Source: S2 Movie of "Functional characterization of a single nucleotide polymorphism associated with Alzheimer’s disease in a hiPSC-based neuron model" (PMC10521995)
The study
The authors use CRISPR/Cas9 to put an Alzheimer's-associated variant, rs148726219, into a human iPSC line (BIONi010-C-13) as one or two copies, turn the cells into excitatory neurons with doxycycline-induced NGN2, and compare them with unedited cells.

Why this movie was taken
It shows the wild-type clone WT-2A1 (non-risk allele, untargeted, from the same editing experiment); companion movies show a heterozygous and a homozygous clone. Neurons were given AAV6-syn-GCaMP6f on day 7, a calcium sensor under the synapsin promoter (white, brighter when calcium rises), and imaged on day 45 on an Opera Phenix at 37°C and 5% CO2. No stimulus is described. Single greyscale panel, no scale bar or clock. Timing is unsure: the methods say 2000 frames at 3 Hz, a figure legend says 1 s per frame, and the file has only about 500 distinct frames.

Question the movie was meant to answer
What calcium activity do wild-type neurons show, in which cells, and how is it arranged in time across the field?

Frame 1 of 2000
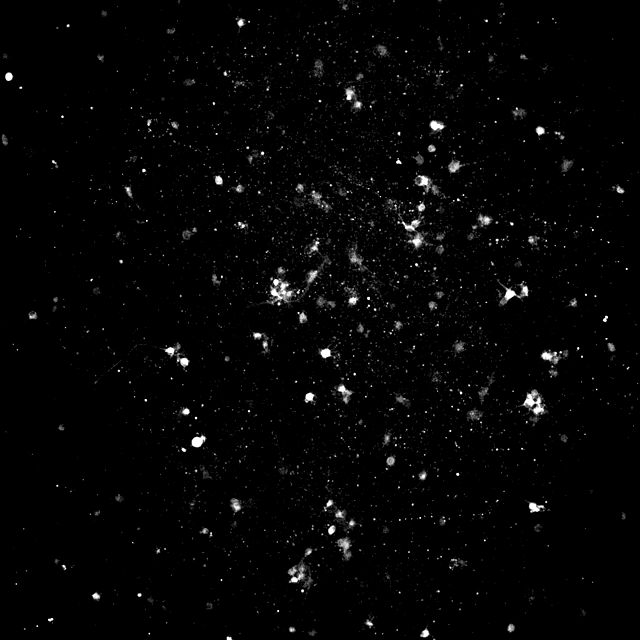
These are human excitatory neurons of the unedited WT-2A1 clone, 45 days old, driven from iPSCs by NGN2 and reporting their own calcium through GCaMP6f. In such neurons, action potentials open voltage-gated calcium channels, and glutamate adds entry through NMDA receptors; the sensor binds that calcium, brightens within tens to hundreds of milliseconds, then dims as pumps and exchangers clear it. With no stimulus described, any flashes should be spontaneous. If recurrent glutamatergic synapses have matured, cells should fire together in bursts; if not, they should flicker independently.

In this opening frame the neurons sit scattered, singly or in small clumps, with somata ranging from faint to saturated. Several extend tapering processes, and one soma shows a dark centre, as expected when GCaMP is kept out of the nucleus. Fine specks and beaded rows between the cells may be axon varicosities and neurite fragments of a much denser network, most of it too dim to see.

Many somata and clumps across the field are lit at once, so the movie may open inside a network-wide burst, but one frame cannot separate high calcium from high sensor expression. The brightest compact, round bodies without visible neurites could be overexpressing or calcium-overloaded, dying cells; only changes over time will identify active neurons.

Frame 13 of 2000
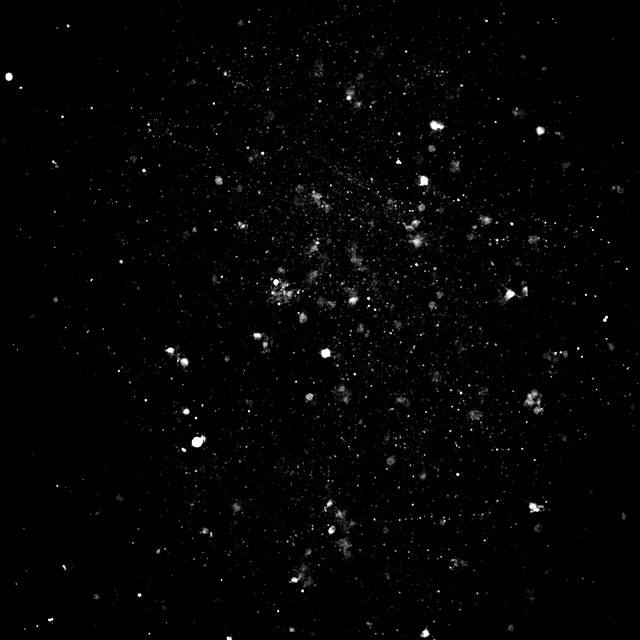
Many neurons are clearing calcium together, so the opening frame probably caught a network-wide burst at or just after its peak. Somata and clumps spread across the field dim, with most of the fall done by frame 5, the next distinct image, and a slower decline after that; several neurites fade from view with them. Pumps and exchangers extruding calcium after a shared burst, probably driven by recurrent glutamate synapses, would do this within the 1 to 4 seconds that one image step spans on the uncertain timing.

Bleaching or focus drift fits the fast drop less well, because the fine specks lose only a few per cent while somata lose a third or more, though mild bleaching may add to the slow decline. A response to the light switching on remains possible.

One ring-shaped soma beside a compact bright body dims, flashes again midway and dims once more, while most neighbours stay low, so cells can also fire individually. The steady round bodies still look like calcium-overloaded or dead cells.

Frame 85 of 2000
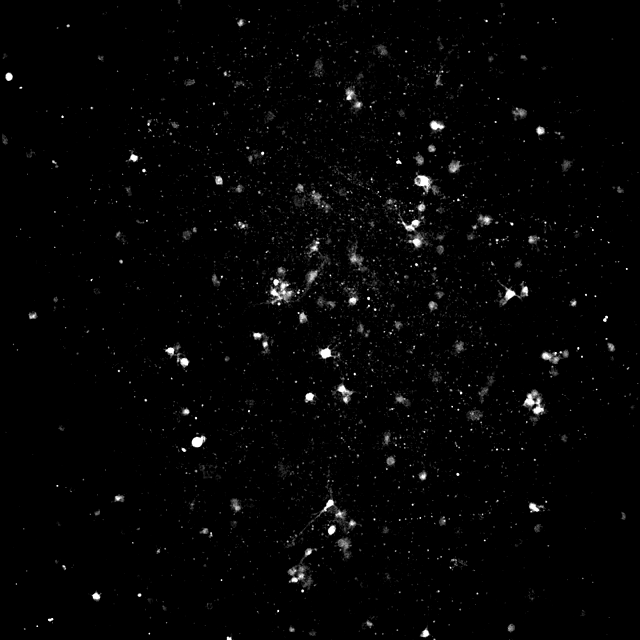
The neurons fire together again, three times in this interval, so the shared calcium rise recurs spontaneously, and a one-off response to the light switching on now looks unlikely. After a quiet stretch, about two thirds or more of the cells brighten together at frames 49, 73 and 85. Each rise fills a single distinct image, and calcium falls most of the way back by the next one (4 frames, about 1 to 4 seconds on the uncertain timing); frames 77 and 81 are low, so 73 and 85 are separate bursts. Recurrent glutamate excitation probably recruits the cells, with vesicle depletion or slow potassium currents ending each burst, though neither is measured here.

Membership varies. The clumped neurons join all three bursts, while the ring-shaped soma is dim at 49, flashes alone at 53, and joins at 73 and 85. The neuron with a long neurite keeps its own slower rhythm: its soma swells to a peak near frame 41, when the network is quiet, fades by 61, and is high again at 85. A soma at the sparse edge of the culture, dark until now, switches on abruptly at 85.

One compact body I listed as possibly dying now shows short processes during bursts, so it is probably a live, strongly labelled neuron; others remain steady.

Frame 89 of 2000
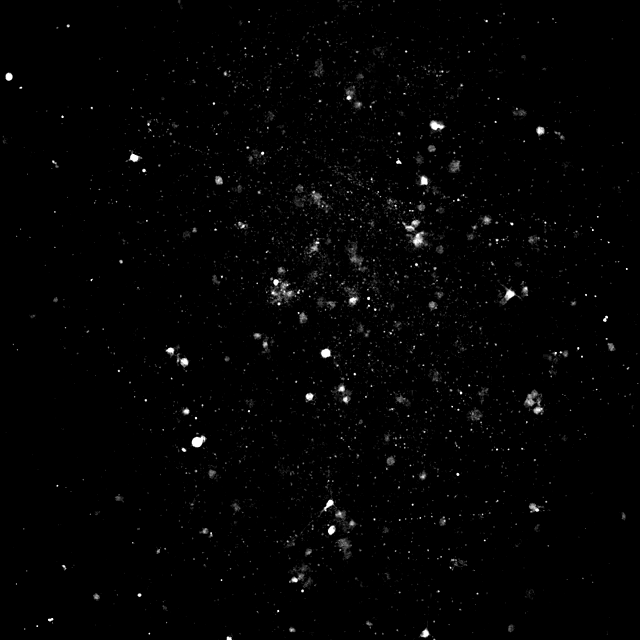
The neurons end their shared burst and clear calcium abruptly: about three quarters of the tracked somata fall between frame 85 and the next distinct image, shown by frame 87 and still there at 89. One image step spans about 1 to 4 seconds, so the true fall may be faster. Firing probably stops across the network at about the same time, letting pumps and exchangers outpace entry.

Clumped neurons dim, the ring-shaped soma disappears beside its still-bright compact neighbour, and the long neurite fades while its soma stays bright. Thin processes clear quickly, probably because of their high surface-to-volume ratio, although their weaker signal also drops below visibility sooner.

One multipolar neuron keeps its processes bright, and a soma in a nearby cluster looks broader, so some cells probably recover late or keep firing. The sparse-edge soma that switched on at 85 goes further up as the network shuts down, so its calcium is held by something other than the shared burst. Nearly unchanged specks argue against focus loss.

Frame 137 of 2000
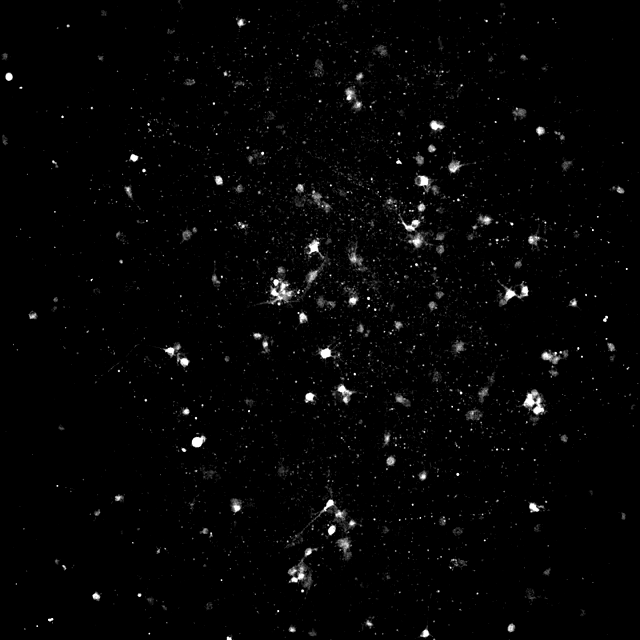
The neurons fire four shared bursts in quick succession, at frames 101, 113, 125 and 137, and the last draws in the most cells, about 86% of the tracked somata. Each fills one distinct image and the network is low in between, so after 101 bursts come every 12 frames (4 to 12 seconds). That pace is consistent with recurrent excitation rebuilding as synaptic vesicles refill or slow potassium currents decay, though anything shorter than one image could be missed.

Frame 129 catches the aftermath of the burst at 125: most somata have already fallen, while the neuron with V-shaped neurites, its neighbouring soma and the edge cluster are still part-way down. Their signal there is slow clearance or late firing, not early recruitment into 137.

Membership stays selective. The ring-shaped soma is bright at 101, 113 and 125 but only about half as bright at 137, when a process-bearing cell beside the large clump and several peripheral somata are at their brightest. The long-neurite neuron skips 113 and is already climbing at 125 and 133 before it fills its neurite at 137, so its slow rhythm happens to peak with the burst. The sparse-edge soma stays saturated throughout, through bursts and pauses alike. Another compact body now shows short processes, so it too is probably live.

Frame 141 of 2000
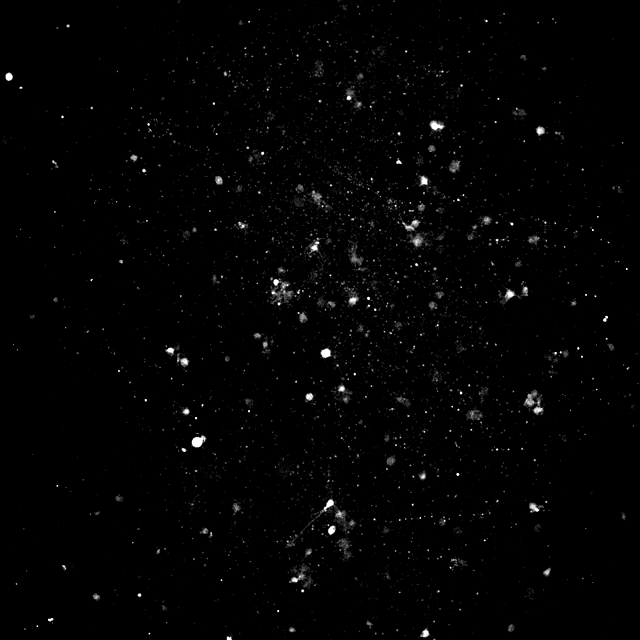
The neurons shut off this larger burst together and clear most of their calcium by the next distinct image, shown by frame 140, within the 1 to 4 seconds that one image step spans. A second abrupt ending like that near frame 87 suggests network-wide firing collapses as a unit, probably through vesicle depletion or slow potassium currents, letting pumps and exchangers outpace entry.

Clearance is uneven. The ring-shaped soma and a spindle-shaped neuron beside the large clump almost vanish, and the clumped neurons dim. The V-shaped and process-bearing pairs stay partly bright, perhaps from higher calcium load, slower extrusion, more sensor or continued firing. The long-neurite neuron does not dim at all: it is at the top of its own slow rise and keeps its neurite visible, so its calcium follows its own firing rather than the network's.

The sparse-edge soma, saturated since frame 85, now starts to fall, ending a plateau of about 60 frames (20 to 60 seconds) that spanned several network bursts. One compact soma loses its surrounding processes but stays saturated, so its steady brightness can hide real activity. A small peripheral soma brightens as the others dim, probably firing late or independently.

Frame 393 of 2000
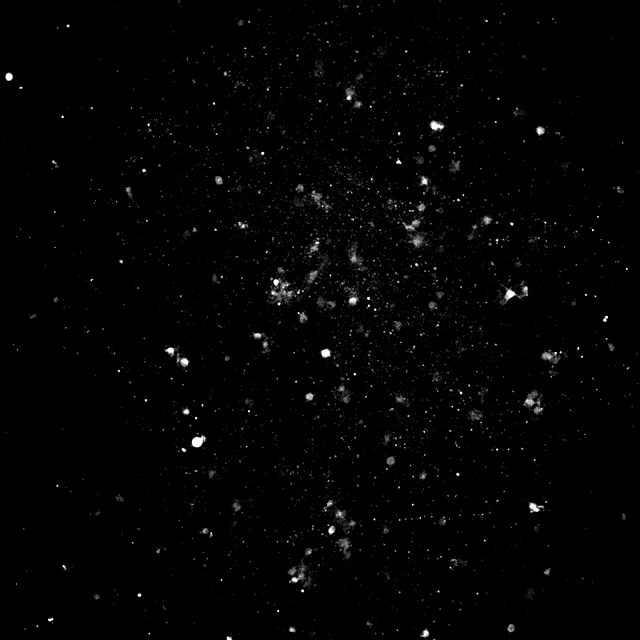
The neurons keep bursting throughout this stretch, with about 14 shared bursts at an irregular spacing of 8 to 32 frames. The widest are at frames 157, 185, 213, 277, 345 and 385, each with 70% or more of the tracked somata, and in nearly every case the field is low again by the next image. In the burst near 185 the large clump, the clustered neurons near the field's edge and the ring-shaped soma all light up together. The short pauses suggest that synapses and excitability recover within a few seconds to tens of seconds, at whatever the true frame rate is.

At frame 393 a subset is active again, 8 frames after the strong burst at 385: the spindle-shaped neuron, low at 389, has risen anew, while the edge cluster is only slightly raised and the ring-shaped soma stays dark. This is a small renewed event, not leftover calcium.

Some cells keep their own timing. The sparse-edge soma, bright at 309, holds a second plateau from about 281 to 333, some 196 frames after its first began. The long-neurite soma waxes and wanes every 40 to 50 frames, so its dimness at 393 is a trough of that cycle; the ring-shaped soma's compact neighbour is also dimmer than at 141, so its brightness is partly raised calcium.

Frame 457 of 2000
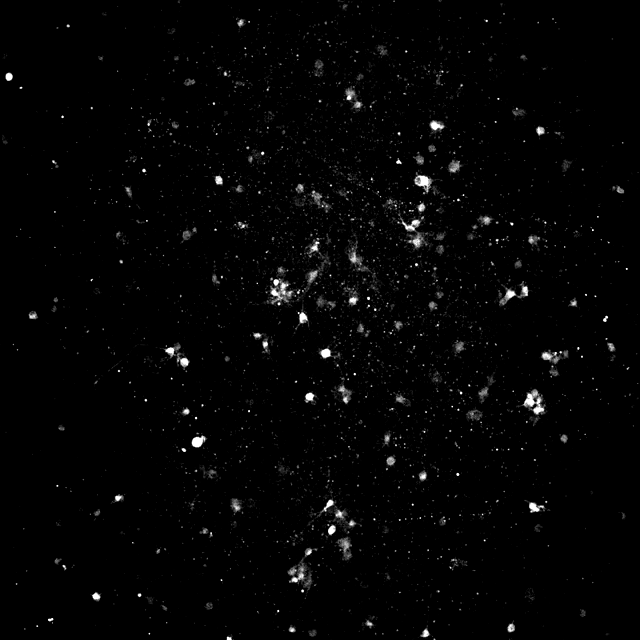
The network fires a run of shared bursts, at frames 413, 421, a smaller one at 449 and the widest at 457. The raised calcium at frame 393 has fallen by 404, so it stayed a small event. About 70% of the tracked somata light up at 413 and again at 421, they subside by 436, a partial burst follows at 449, and 457 recruits over 80%. Gaps as short as 8 frames (about 3 to 8 seconds) sit beside one of 28, so bursting is irregular, and a burst does not always leave the network refractory.

Partners change even between neighbouring bursts: the ring-shaped soma is lit at 413, 449 and 457 but has dimmed at 421. The larger burst draws in a neuron below the large clump that was only moderately raised before and now fills its short processes, plus several peripheral somata. The neuron with V-shaped neurites is bright at 445, one image before the partial burst at 449. It may be easily excited or receive early input, but one such case does not show that it starts bursts. Its neighbouring soma stands out at 436 while the network is low, so individual firing persists. The long-neurite neuron peaks at 421 to 425, later than the burst at 413, in step with its own slow cycle.

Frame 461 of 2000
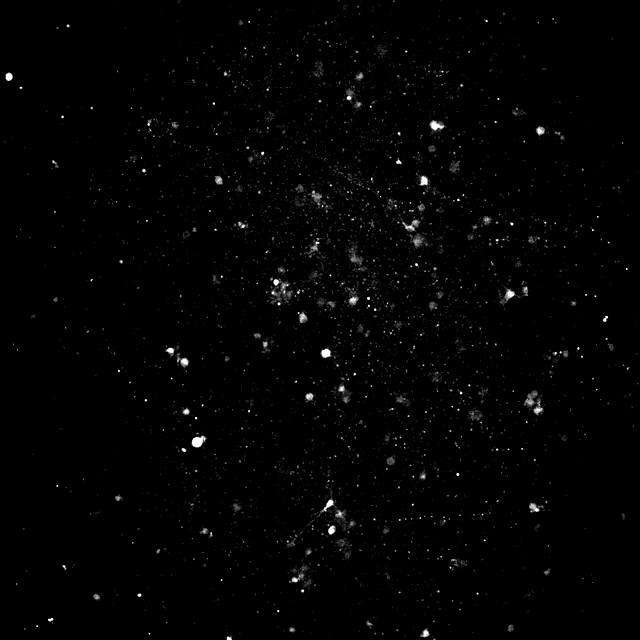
The neurons end this burst together too, clearing most of their calcium by the next distinct image, shown by frame 460 (one image step, about 1 to 4 seconds). The repeat strengthens the idea that firing stops network-wide, probably as vesicles run low or slow potassium currents build, while pumps and exchangers outpace entry. The ring-shaped soma and the spindle-shaped neuron nearly vanish, the edge cluster dims, and the neuron below the large clump loses its processes; unchanged fine specks argue against focus loss.

The V-shaped and process-bearing pairs again stay partly bright, as they did at 141. This recurrence suggests a stable cell property, such as slow extrusion, high sensor level or prolonged firing, rather than chance.

The long-neurite neuron goes the other way: its soma holds its calcium and the far part of its neurite becomes clearer as its neighbours dim. Its calcium began to rise at the burst but, as at 141, outlasts it, which fits a slow cycle of its own. The same small peripheral soma that brightened after 137 also lights up now, so firing just after the network stops may be a habit of that cell. The shutdown does not silence every cell.

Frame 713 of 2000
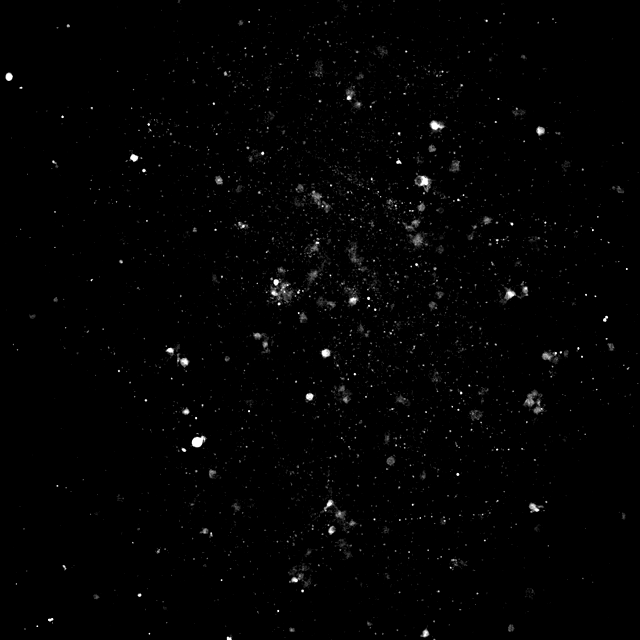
The network goes on firing shared bursts, but less often than at the start of the movie. Ten stand out in this interval; the widest are at frames 485, 513, 613 and 701, and 613 and 701 recruit about as many cells as the burst at 457. Between them come pauses of up to 68 frames, the longest so far, so recurrent excitation probably reaches the threshold for spreading less easily.

The soma at the sparse edge of the culture holds two further plateaus, from about 477 to 529 and from 681 into this frame. They begin abruptly, last about 50 frames (17 to 50 seconds) and recur every 200 or so, far slower than the network bursts. A long-lasting depolarisation or internal calcium release could do this; the movie cannot tell which.

Smaller events continue. The pair containing the multipolar neuron and one isolated round soma are raised at 545 while the ring-shaped soma stays dark. At 713 the ring-shaped soma is lit with only a few partners, 12 frames after the burst at 701 and with low calcium in between, so it probably receives enough local input, or is excitable enough, to fire in smaller events. The V-shaped neuron is dimmer than at 461, consistent with calcium clearance. The isolated round soma's changing brightness makes it probably alive.

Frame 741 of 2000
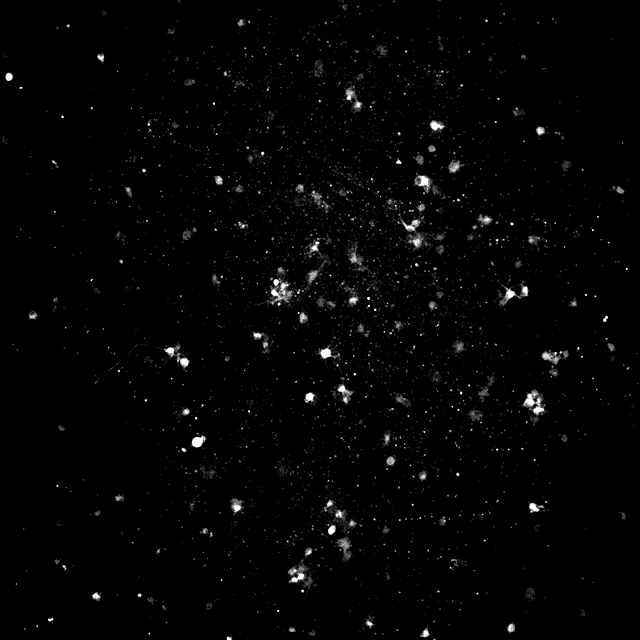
The network fires a small shared burst and then, almost at once, a much larger one. The activity at frame 713 was a small group event after the burst at 701; the ring-shaped soma is darker by 718. Most neurons then stay low, with a minor rise near 725, until the edge cluster, the isolated round soma and, more weakly, the ring-shaped soma rise together at 733, drop at 737, and join the widespread peak at 741. The gap of 8 frames (about 3 to 8 seconds) is as short as that between 413 and 421 or 449 and 457, so a partial burst probably uses up too little vesicle supply, or recruits too little potassium current, to prevent another.

The larger burst lets a neuron toward the sparse side show an extremely long, thin neurite that was invisible before, and it recruits many peripheral somata. The long-neurite neuron near the lower clump is out of step: it peaked near 725 and its neurite has already faded by 741. The V-shaped neuron brightens at 722, ahead of the minor rise at 725 rather than of the main burst, so a pacemaker role is not supported. The isolated round soma tracks both bursts, so it is almost certainly alive and connected. The sparse-edge soma has ended its plateau by 733 and is dark at the peak, so it keeps its own schedule.

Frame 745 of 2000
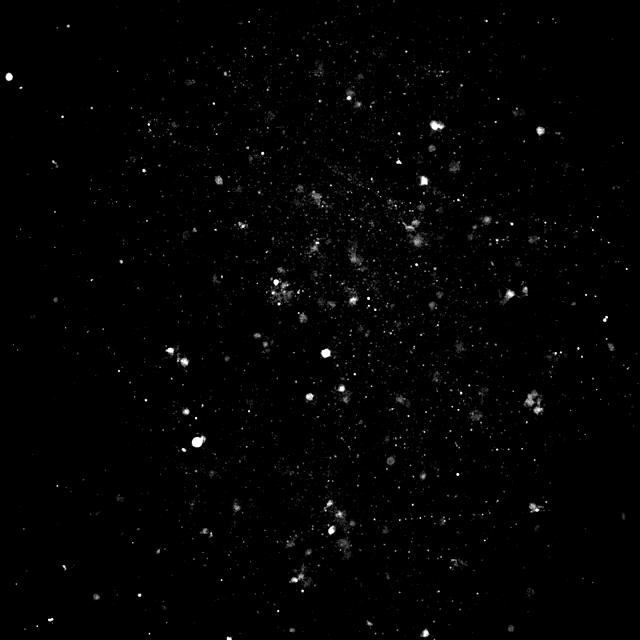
The neurons end this large burst together, again in one step: most of the visible calcium fall is done by the next distinct image, shown by frame 743 (about 1 to 4 seconds). The preceding small burst did not noticeably prolong shutdown, so the large burst probably still drove the network into vesicle depletion or slow potassium currents, letting pumps and exchangers outpace entry. Unchanged fine specks argue against focus loss.

The ring-shaped and spindle-shaped neurons nearly vanish, as do several peripheral somata recruited at the peak, perhaps because those cells carried less calcium or less sensor. The V-shaped and process-bearing pairs stay partly bright for a third time, which strengthens the case for a stable cell property; the edge cluster also keeps some signal.

The neuron toward the sparse side loses its extremely long neurite from view while its soma stays bright, so a thin process can clear, or drop below visibility, within one image. The long-neurite neuron near the lower clump is on the falling side of its own cycle. No soma clearly brightens as the others fall, and the peripheral soma that fired after 137 and 457 stays dark, so late firing is not a fixed part of burst endings.

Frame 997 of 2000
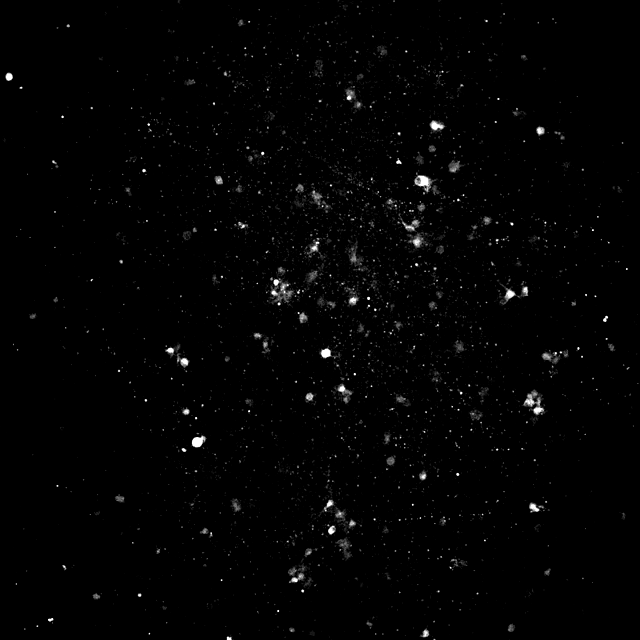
The neurons keep bursting together, with about a dozen shared bursts before this frame; the widest are at frames 769, 841 and 897, each with roughly three quarters or more of the tracked somata, while those at 871 and 997 involve about half. Most come 8 to 28 frames apart, so the cells can re-excite one another soon after a collapse, probably as vesicles refill and slow potassium currents decay. After 897 comes the longest pause, nearly 100 frames (about 33 to 100 seconds) without a clearly shared burst, apart from a weak rise at 985.

The pause is not silence. The ring-shaped soma flashes repeatedly through it, near 909, 921, 933, 949, 957 and 973, so it fires without the network's help or with only a few partners. The sparse-edge soma holds another plateau from about 889 to 937, and a different sparse-side soma flashes near 955.

One soma touching the multipolar neuron behaves differently again: its calcium jumps near 793 and stays high for about 100 frames, declining slowly across several bursts. Sustained firing or slow clearance could explain this. The V-shaped neuron shows its neurites at 787 between bursts. The ring-shaped soma's compact neighbour dims markedly at 829 and then recovers, which strengthens the case that it is a live cell with often-raised calcium.

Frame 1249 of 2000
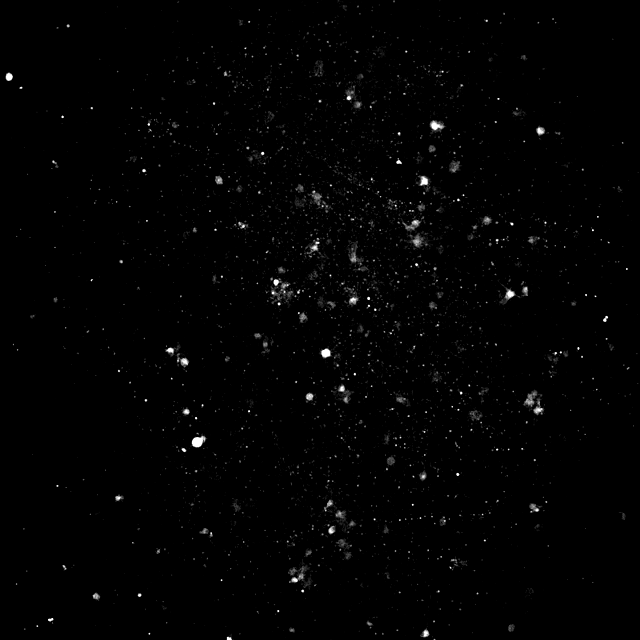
The network keeps bursting, with about a dozen shared rises: a pair at frames 1033 and 1041, then the widest at 1069, 1113, 1169 and 1225, each with more than 70% of the tracked somata, and smaller ones between. The field is low at 1249 simply because this frame falls between bursts. The ring-shaped soma, edge cluster and large clump are raised at 1039 and 1123. At 1081 the edge cluster and large clump are low while the ring-shaped soma is lit, as at 713; this supports its firing in smaller events. It goes dark within an image or two each time, so its four lit samples in a row are repeated firing rather than one long calcium rise.

The ring-shaped soma is not silent after 1165: it flashes at about 1189, strongly at 1197 and weakly at 1213, partly with the network. Neither vesicle depletion nor lasting potassium current needs to be invoked. The multipolar neuron keeps visible processes, and well-preserved specks argue against strong bleaching or focus loss.

The sparse-edge soma is in another plateau at 1081, from about 1073 to 1121, and so ignores the burst at 1113. Other cells on the sparse side brighten by 1207 and 1249 while the network is low.

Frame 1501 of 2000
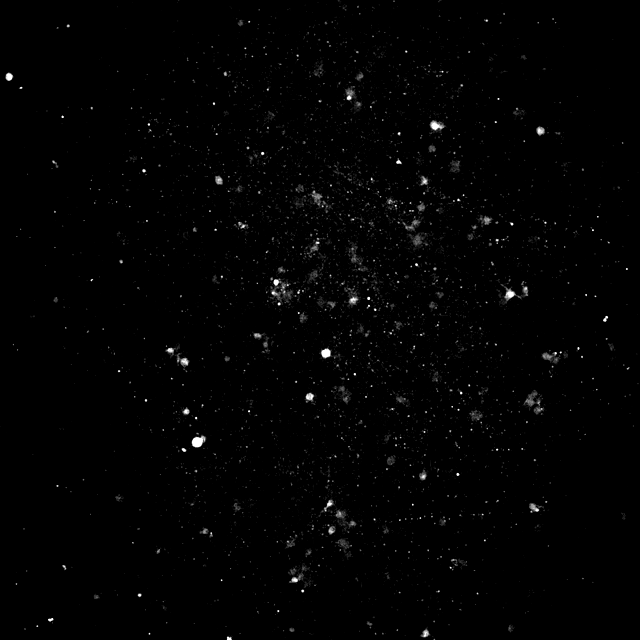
The neurons are still bursting together, with nine shared rises: wide ones at frames 1289, 1297 and 1313, then, after a pause of more than 60 frames, smaller ones at 1377, 1401, 1417, 1437 and 1469. The later ones involve roughly 40 to 60% of the tracked somata against almost 70% at 1313, so recurrent excitation still recruits the network but less completely. The rises at 1375 and 1417 are separate bursts, with low calcium and another burst between them. The ring-shaped soma lights up at 1291, 1375 and 1417 but stays dark at 1313, the widest burst, so even a frequent participant can sit one out. The isolated round soma is bright at all three sampled rises.

During the pause the V-shaped neuron shows a bright neurite at 1333 while its neighbouring soma stands out in a low network, as at 436; this pair probably fires readily outside large bursts. The sparse-edge soma is bright at 1291 and 1459 because it holds two plateaus, from about 1257 to 1309 and from 1433 to 1469; the interval between them and their length are both shortening.

By 1501 the ring-shaped soma's compact neighbour has dimmed again, while the multipolar neuron still shows its processes and a group near the edge cluster is brighter than at 1249, so the quiet is uneven.

